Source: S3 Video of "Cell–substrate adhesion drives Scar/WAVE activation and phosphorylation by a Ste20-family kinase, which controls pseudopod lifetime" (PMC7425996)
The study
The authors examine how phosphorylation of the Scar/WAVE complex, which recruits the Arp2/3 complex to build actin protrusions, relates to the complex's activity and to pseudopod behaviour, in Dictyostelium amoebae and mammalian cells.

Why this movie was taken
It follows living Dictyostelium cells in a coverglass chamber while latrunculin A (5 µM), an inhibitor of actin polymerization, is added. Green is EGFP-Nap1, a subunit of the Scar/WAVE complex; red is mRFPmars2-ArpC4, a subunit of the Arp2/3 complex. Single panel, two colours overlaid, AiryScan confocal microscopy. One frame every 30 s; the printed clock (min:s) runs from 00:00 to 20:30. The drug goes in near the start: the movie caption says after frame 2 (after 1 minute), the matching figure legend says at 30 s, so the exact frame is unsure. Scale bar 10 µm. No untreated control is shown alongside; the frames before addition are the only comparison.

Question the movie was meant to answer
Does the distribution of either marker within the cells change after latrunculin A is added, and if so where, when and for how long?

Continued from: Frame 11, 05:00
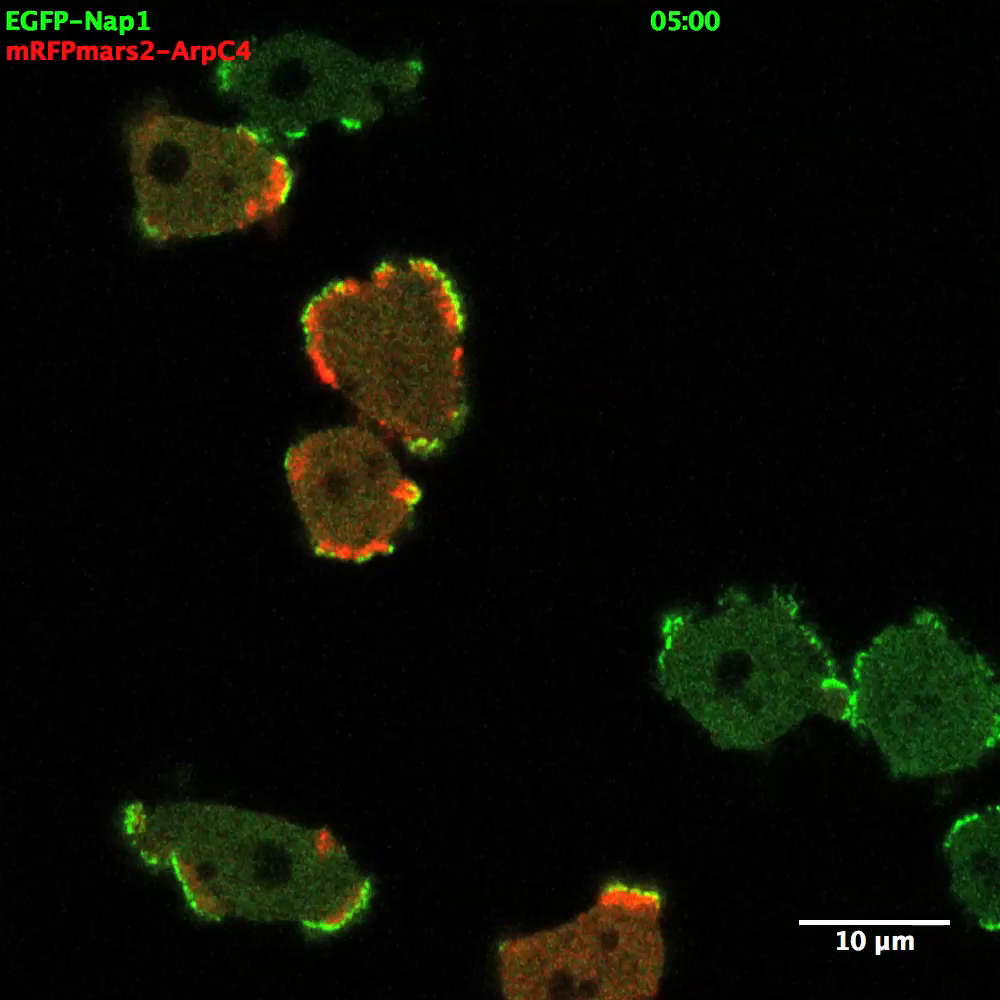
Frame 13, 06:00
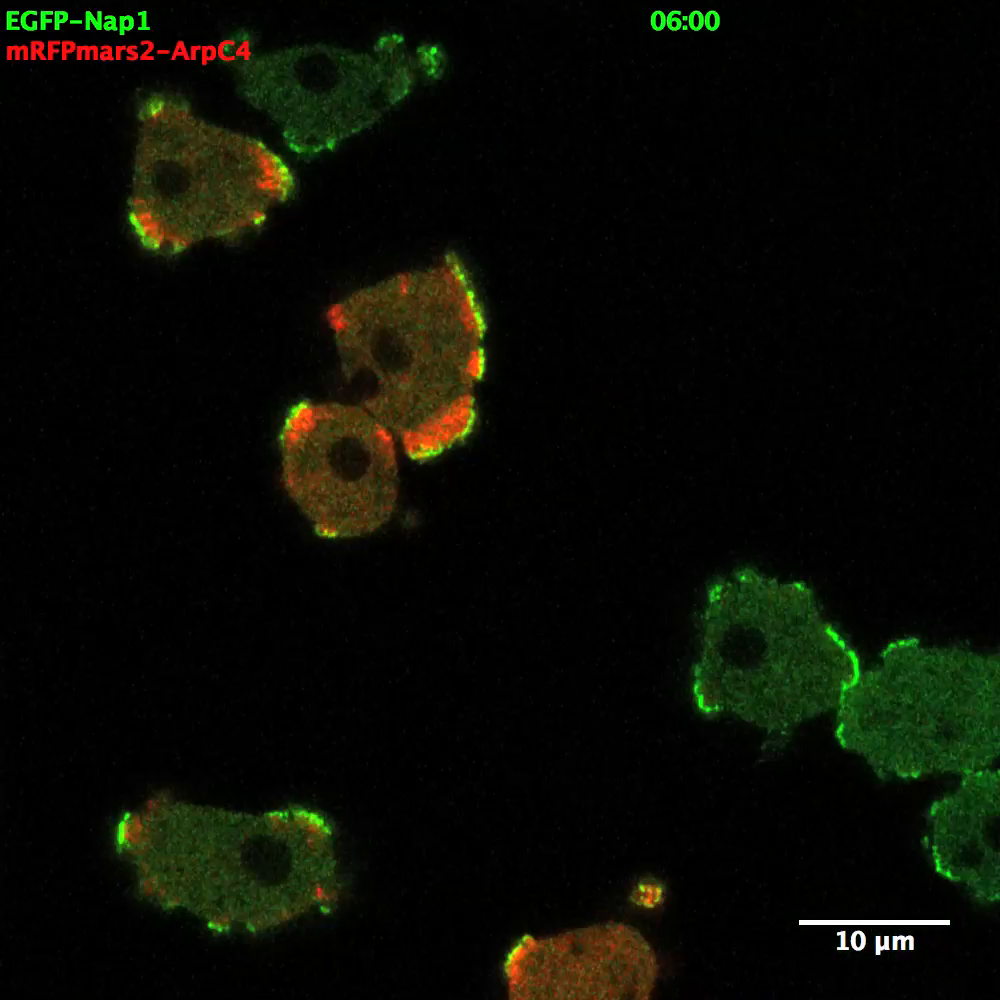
The cells are still moving Scar/WAVE and Arp2/3 to new edges about five minutes after the probable drug addition, and both remain more widespread than at the start. The central cell's lower corner, where ragged Nap1 held little ArpC4 at 05:00, gains small patches by 05:30 and a Nap1-edged ArpC4 lobe about 2 µm deep by 06:00. That weakens the idea that ragged Nap1 marks a stalled protrusion: Arp2/3 can still be recruited there.

The same cell's opposite flank folds into a knob over a concave notch, then loses Nap1 while an ArpC4 patch remains, again consistent with network outlasting its activator. The upper cell nearly clears its front by 05:30 and rebuilds it by 06:00, while a second zone persists at its opposite corner.

The lower cell loses its dense cap and starts another at one corner. A rounded fragment carrying both markers now lies beyond its old front; it may be a detached piece or a protrusion joined out of plane. Whether these zones contain growing filaments cannot be told without an actin marker.

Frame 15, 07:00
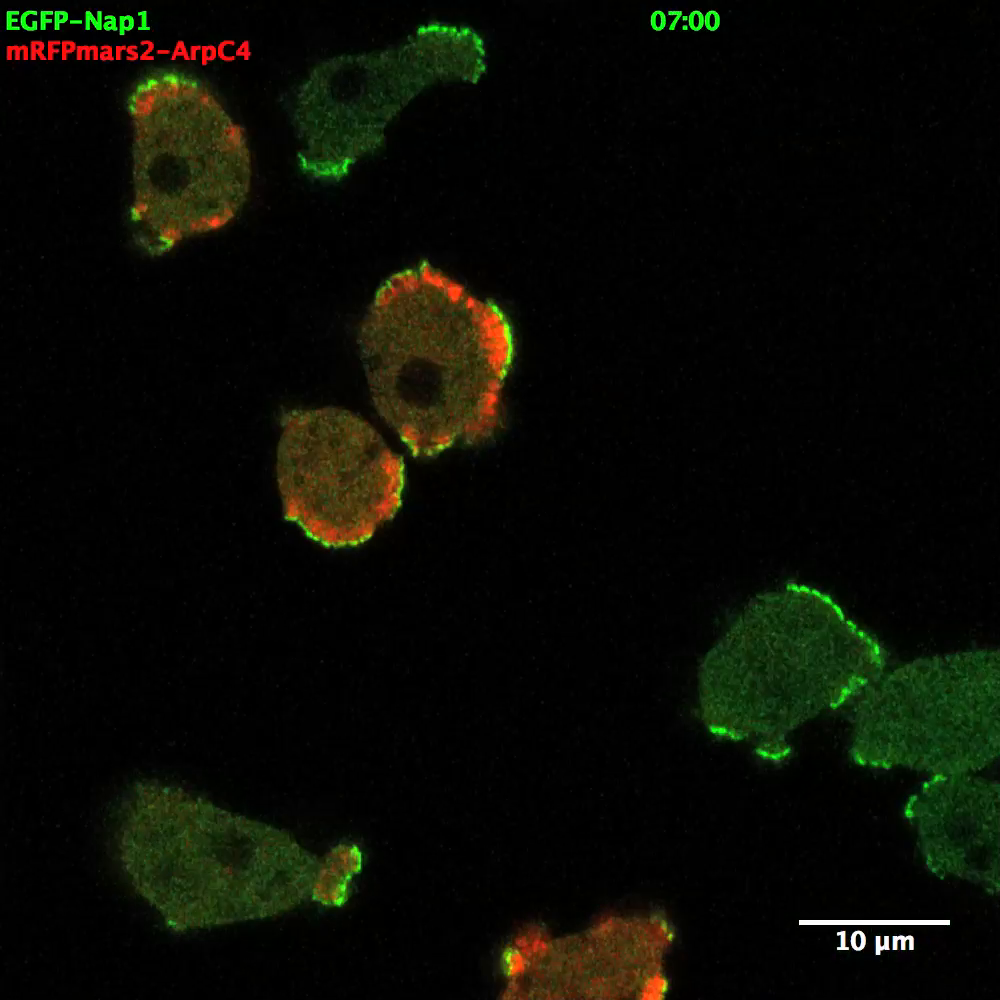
The cells are still replacing Scar/WAVE and Arp2/3 fronts within 30–60 s, six minutes or so after the probable drug addition. Bright Nap1 stays on nearly a quarter of the outlines, so sites are exchanged while the overall enrichment holds. The central cell's round neighbour shows this best: it drops its Nap1-capped patch and, by 06:30, builds a broad ArpC4 crescent under Nap1 on the opposite side, which persists at 07:00.

The central cell first resolves into separate Nap1-capped lobes, then links ArpC4 into a nearly continuous band along that side. Nap1 covers only parts of this band; the lower lobe has lost its cap while diffuse ArpC4 remains. The upper cell likewise leaves ArpC4 in a Nap1-poor knob at 06:30 before withdrawing it. Both fit network outlasting its activator.

The lower-left cell clears one end and confines both markers to a narrow-necked knob, perhaps a collapsing protrusion.

The lower cell's isolated fragment vanished by 06:30, when a marked corner appeared nearby, so a protrusion joined out of plane is more likely than detachment.

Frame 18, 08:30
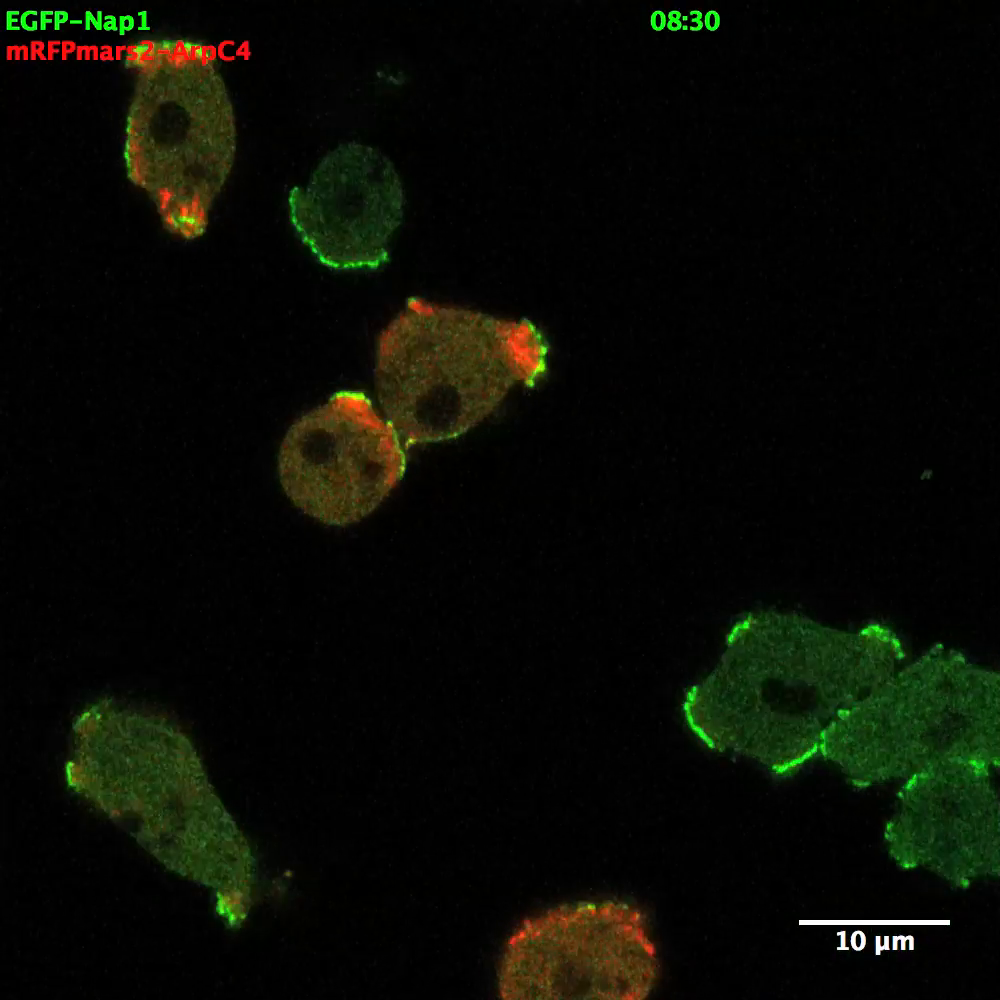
The cells still start and end protrusions within 30–60 s, and the central cell now shows the order of shutdown clearly. Its upper arc carries Nap1 over ArpC4 at 07:30, loses nearly all its Nap1 by 08:00 while ArpC4 remains, and keeps only a corner patch by 08:30. Scar/WAVE therefore leaves first, and the Arp2/3 zone probably disperses once it is no longer renewed. The same cell's other cap keeps both markers throughout, so shutdown is local.

The Nap1-rich cell near the upper cell resolves two opposing fronts into one: one end narrows and withdraws, while Nap1 at the other spreads into a long arc. Competition between fronts could explain this without the drug.

The round neighbour, that Nap1-rich cell and the lower cell now have rounder bodies, and the lower cell's dense corner has given way to a thin, patchy ArpC4 rim. This may be latrunculin action, but the neighbour's new Nap1-capped ArpC4 zone beside the contact shows that recruitment continues, and bright Nap1 still covers nearly a quarter of the outlines.

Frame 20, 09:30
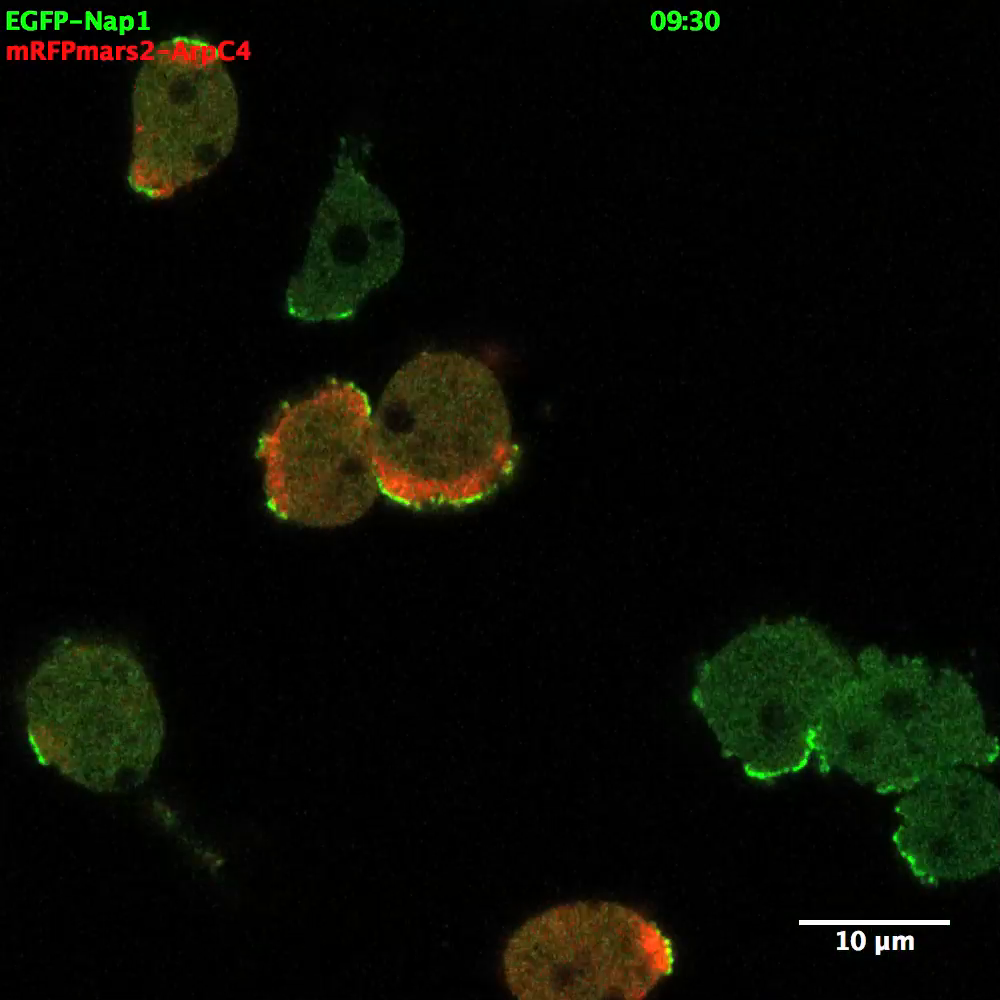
The cells are still starting new Scar/WAVE and Arp2/3 zones about nine minutes after the probable drug addition, and the central cell now shows the order of start-up. Its lower margin, which carried a thin Nap1 line with little ArpC4 at 08:30, has ArpC4 about 2 µm deep beneath Nap1 by 09:00, and the crescent spreads further along that side by 09:30. Scar/WAVE thus arrives before ArpC4 fills in, as expected if it activates Arp2/3. Meanwhile the cell's older cap shrinks and disappears, probably through competition between fronts.

The round neighbour extends its Nap1-edged ArpC4 zone onto its free flank and clears the contact side. The lower cell turns its thin rim into one dense cap, so its earlier thinning was not a lasting loss.

The lower-left cell rounds up, leaving a thin trailing strand, yet forms a new Nap1 arc. The Nap1-rich cell near the upper cell becomes tapered behind a short front. On average, however, the outlines are now rounder than in the first frames, as expected if latrunculin limits protrusion. Bright Nap1 has eased to about 15% of the outlines, still about three times its starting level.

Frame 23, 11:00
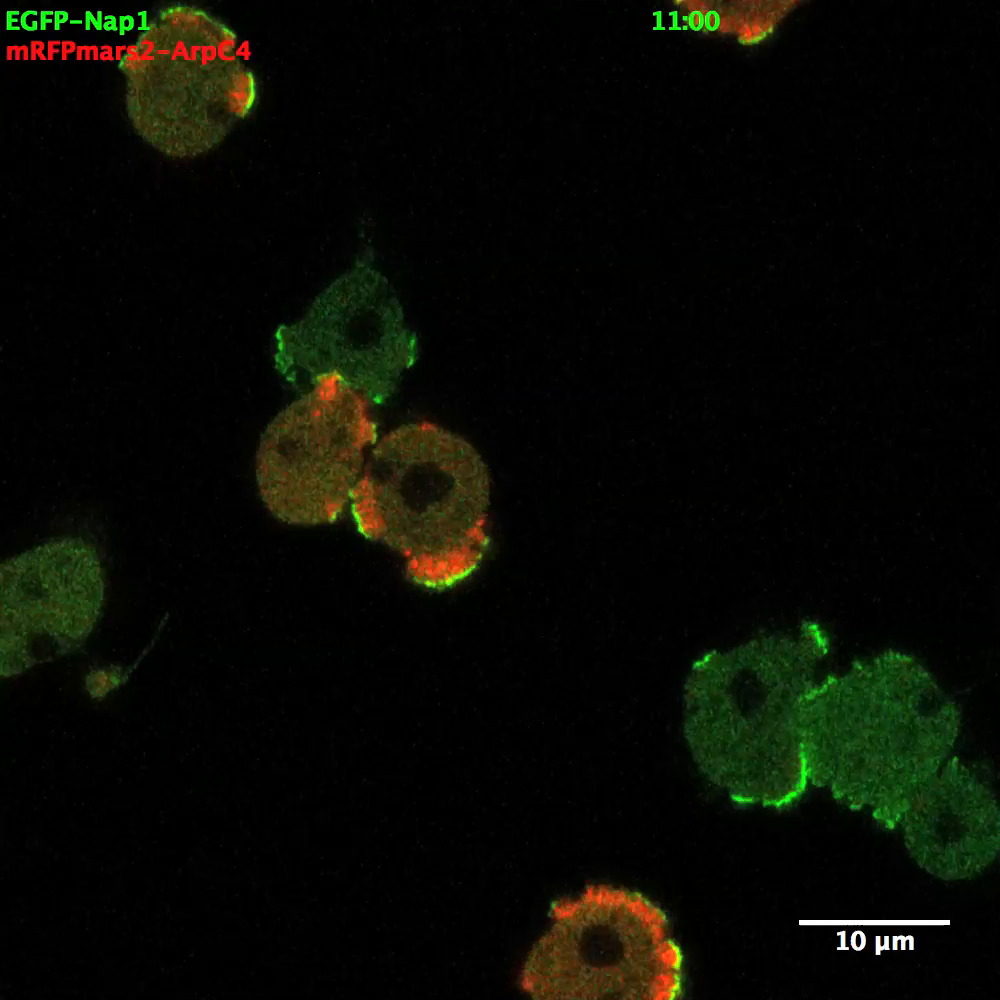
About ten minutes after the probable drug addition, the cells are still moving Scar/WAVE and Arp2/3 between sites. The round neighbour joins its patches into one crescent by 10:00, starts a Nap1-capped ArpC4 front at its opposite end by 10:30, and has lost most of it by 11:00. The central cell extends both markers along the contact side, then divides them into two caps with a bare stretch between, as in pseudopod splitting.

The upper cell repeats the shutdown order: its lower protrusion lacks clear Nap1 by 10:00, keeps an ArpC4 nub at 10:30 and is gone at 11:00, as a new front forms on its flank. The lower cell's ArpC4 spreads into a wide rim, only partly covered by Nap1.

The Nap1-rich cell advances into the round neighbour, and its front becomes two side patches, perhaps because contact suppresses recruitment.

Such relocation does not show that polymerization is intact. In neutrophil-like cells, the complex still assembles on the membrane when latrunculin has removed actin polymer (PMC8185649). The continuing shape changes do suggest that some actin still works.

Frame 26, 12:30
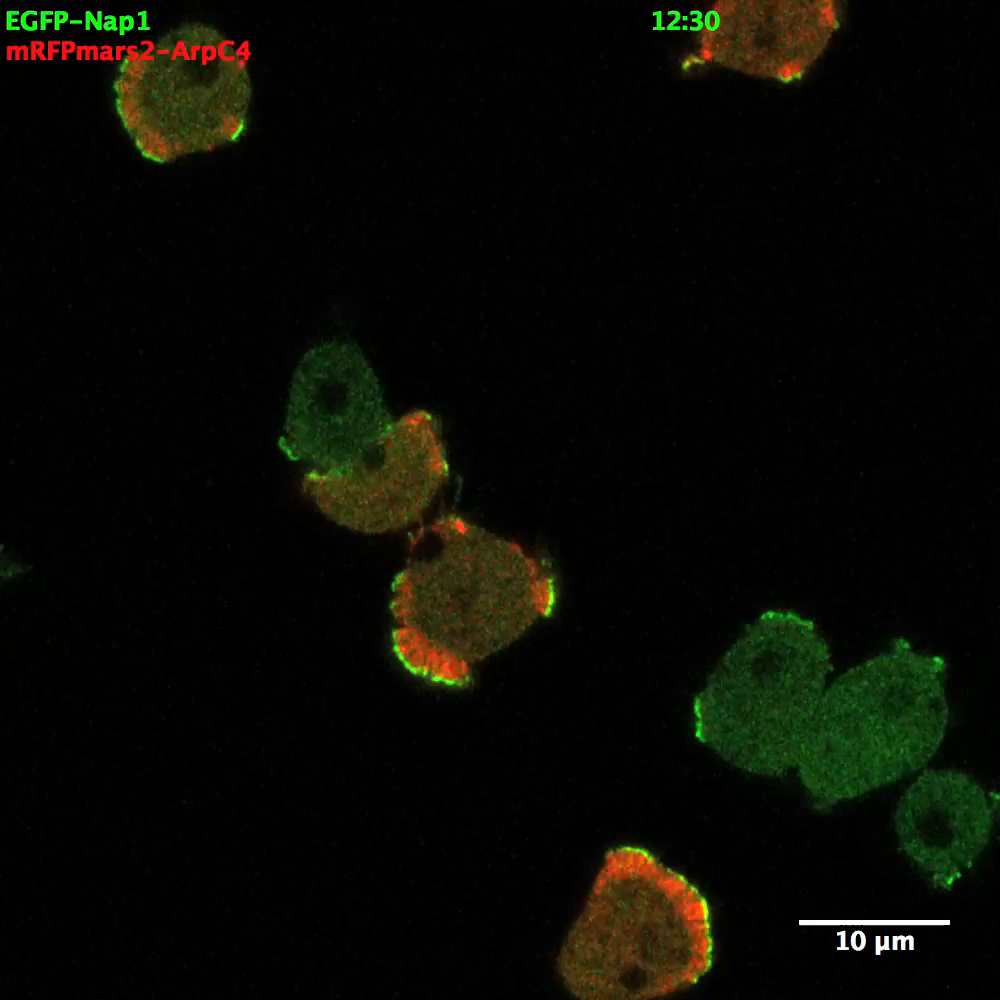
The cells are still opening and closing Scar/WAVE fronts about twelve minutes after the probable drug addition, but not all fronts are brief. The central cell merges into one broad, Nap1-edged front by 11:30 and splits it by 12:00. By 12:30 it has enlarged the lower branch, with ArpC4 about 2 µm deep, while the other branch shrinks, as expected if fronts compete. The upper cell replaces its small front with a long Nap1-edged ArpC4 band on the opposite flank. The lower cell is steadier, keeping its wide ArpC4 rim throughout and gaining fuller Nap1 cover; Arp2/3 is either being renewed there or leaving slowly, which these markers cannot separate.

The Nap1-rich cell lines its contact with the round neighbour with a Nap1 arc at 11:30, weakening my suggestion that contact suppresses recruitment, then loses most of it. The neighbour becomes cup-shaped around it, with ArpC4 at the two horns; it may be wrapping actively or simply be indented.

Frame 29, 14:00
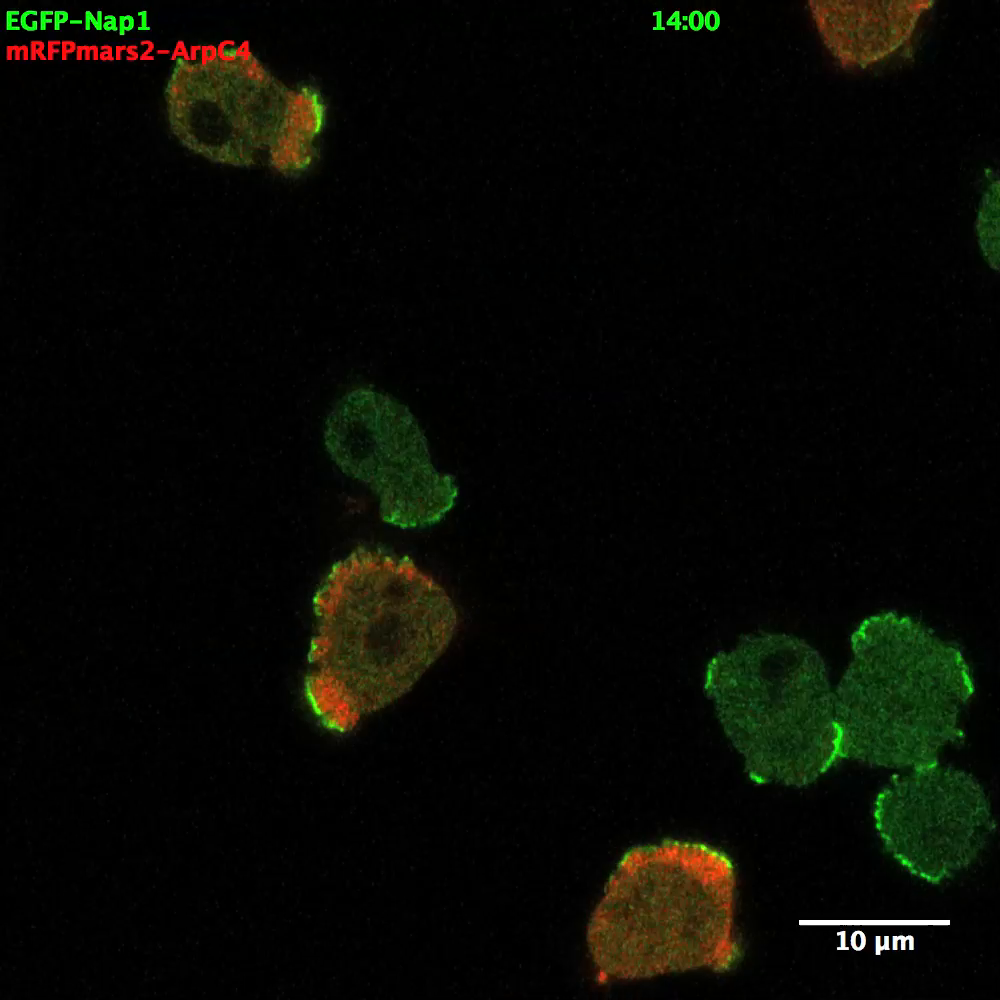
The cells are still letting fronts compete and strengthening the winners about thirteen minutes after the probable drug addition, with bright Nap1 on more than a fifth of the outlines. The upper cell's long band is gone by 13:00, while its small opposite cap grows into a Nap1-edged, ArpC4-filled protrusion about 3 µm long by 14:00; the larger front does not always win. The central cell loses its minor branch and joins the rest into one crescent by 13:00. That crescent then breaks up, leaving a dense Nap1-capped lobe and small beaded patches above it.

The lower cell narrows its rim to one broad front. The small Nap1-rich cell at the edge of its group trades short patches for a beaded arc, but similar arcs have come and gone before.

The round neighbour shrinks and nearly vanishes from the plane by 13:30, as the Nap1-rich cell advances into its place with a Nap1-lined front. It was probably displaced vertically, which favours passive indentation over active wrapping.

